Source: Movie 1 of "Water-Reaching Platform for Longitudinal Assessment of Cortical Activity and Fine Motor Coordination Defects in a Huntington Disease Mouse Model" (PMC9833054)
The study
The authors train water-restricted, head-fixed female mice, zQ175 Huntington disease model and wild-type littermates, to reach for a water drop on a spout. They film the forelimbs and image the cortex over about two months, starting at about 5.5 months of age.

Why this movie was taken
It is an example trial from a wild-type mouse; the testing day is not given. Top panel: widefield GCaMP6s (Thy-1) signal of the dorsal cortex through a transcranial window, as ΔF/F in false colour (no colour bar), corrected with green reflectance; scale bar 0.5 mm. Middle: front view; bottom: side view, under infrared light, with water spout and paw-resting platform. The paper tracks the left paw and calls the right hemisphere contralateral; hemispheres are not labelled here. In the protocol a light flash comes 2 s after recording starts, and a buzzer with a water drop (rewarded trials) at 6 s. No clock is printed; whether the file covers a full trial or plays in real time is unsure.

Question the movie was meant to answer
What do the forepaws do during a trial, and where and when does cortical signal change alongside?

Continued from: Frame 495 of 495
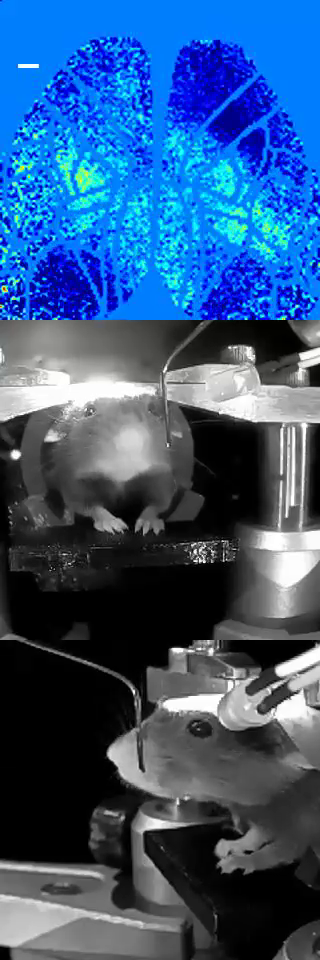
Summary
Cortical excitatory neurons work with brainstem, spinal cord and sensory feedback to move a forepaw to water; GCaMP6s reports their pooled calcium with a lag. Times assume even playback from recording start, with the water (frame 241) at 6 s, giving 40 frames per second; water appears at about the same frame in Movie 2.

For 6 s the mouse waited with both paws planted while its retrosplenial–medial frontal network rose and fell in two main episodes (about frames 94–134 and 174–200), each beginning just after the face moved. After the water came, the whiskers fanned (258–259, 6.4 s) and the support paw stepped inward (261, 6.5 s). A focal lateral sensory rise, then medial frontal activity, grew in one hemisphere before the other paw lifted (270–271, 6.7 s), met the drop (275–276, 6.9 s) and carried it to the mouth. Sensorimotor cortex became strongly active on both sides, with retrosplenial and visual cortex following. The mouse then probably licked its paw, the jaw cycling at about 6 per second, while activity narrowed to one hemisphere's forelimb cortex (391, 9.8 s). That faded as the paw came down (393–420, 9.8–10.5 s), while hindlimb and trunk cortex brightened. Jaw movement at about 5 per second continued to the end (12.4 s).

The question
The movie answers partly. One forepaw braces while the other reaches, brings the water to the mouth, holds and returns (261–420). Cortical signal rises in a probable barrel focus and medial frontal cortex before the reaching paw lifts (262–270), becomes bilateral through the reach (272–278), includes mouth-related cortex on both sides during licking (peak near 326), persists in one hemisphere's forelimb sensorimotor cortex during holding (329–391) and moves to body-support areas as the paw returns (from about 397).

The order is visible, but causes are not: whisking, licking, posture and arousal overlap with the reach, display limits hide peaks and lows, and hemispheres are unlabelled. The leader is probably contralateral. A cortex-wide flicker near 8 per second, probably the blood pulse, and brief flashes beside the midline vein limit what fast changes can mean. The first whisking and midline rise came 0.25–0.35 s after the expected light, but no flash or clear visual response is seen, and this is one trial.

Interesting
1. A small lateral sensory focus, probably barrel field, appeared about 0.1 s after the whiskers fanned and about two frames before its medial frontal partner (262–264), ahead of the reach. A lateral sensory focus in the same image hemisphere also brightens around the water in Movie 2's HD trial. Whisker contact might help locate the spout or trigger the reach. The timing is clear; the role is a guess. Trim whiskers or silence barrel cortex across trials, and track whisker contacts with high-speed video.

2. Hindlimb and trunk cortex turned upward as the returning paw left the mouth, about ten frames before it landed, and rose faster opposite the leader (397–405). This could be postural preparation or feedback from weight shifting. I am fairly sure landing touch did not start it, but unsure which explanation holds. Force sensors under all limbs with hindlimb video, aligned to imaging, would separate them.

3. The midline network rose without a reach, each time just after facial movement, and its stronger hemisphere changed between episodes (94–134, 174–200). It may track arousal or facial movement rather than reach planning. Confidence is moderate for these slow rises. The briefest midline flashes (180–182, 465–468) are probably largely blood or brain movement. Regress the signal on pupil, whisking, pulse and limb motion over many trials, with GFP-only control mice.

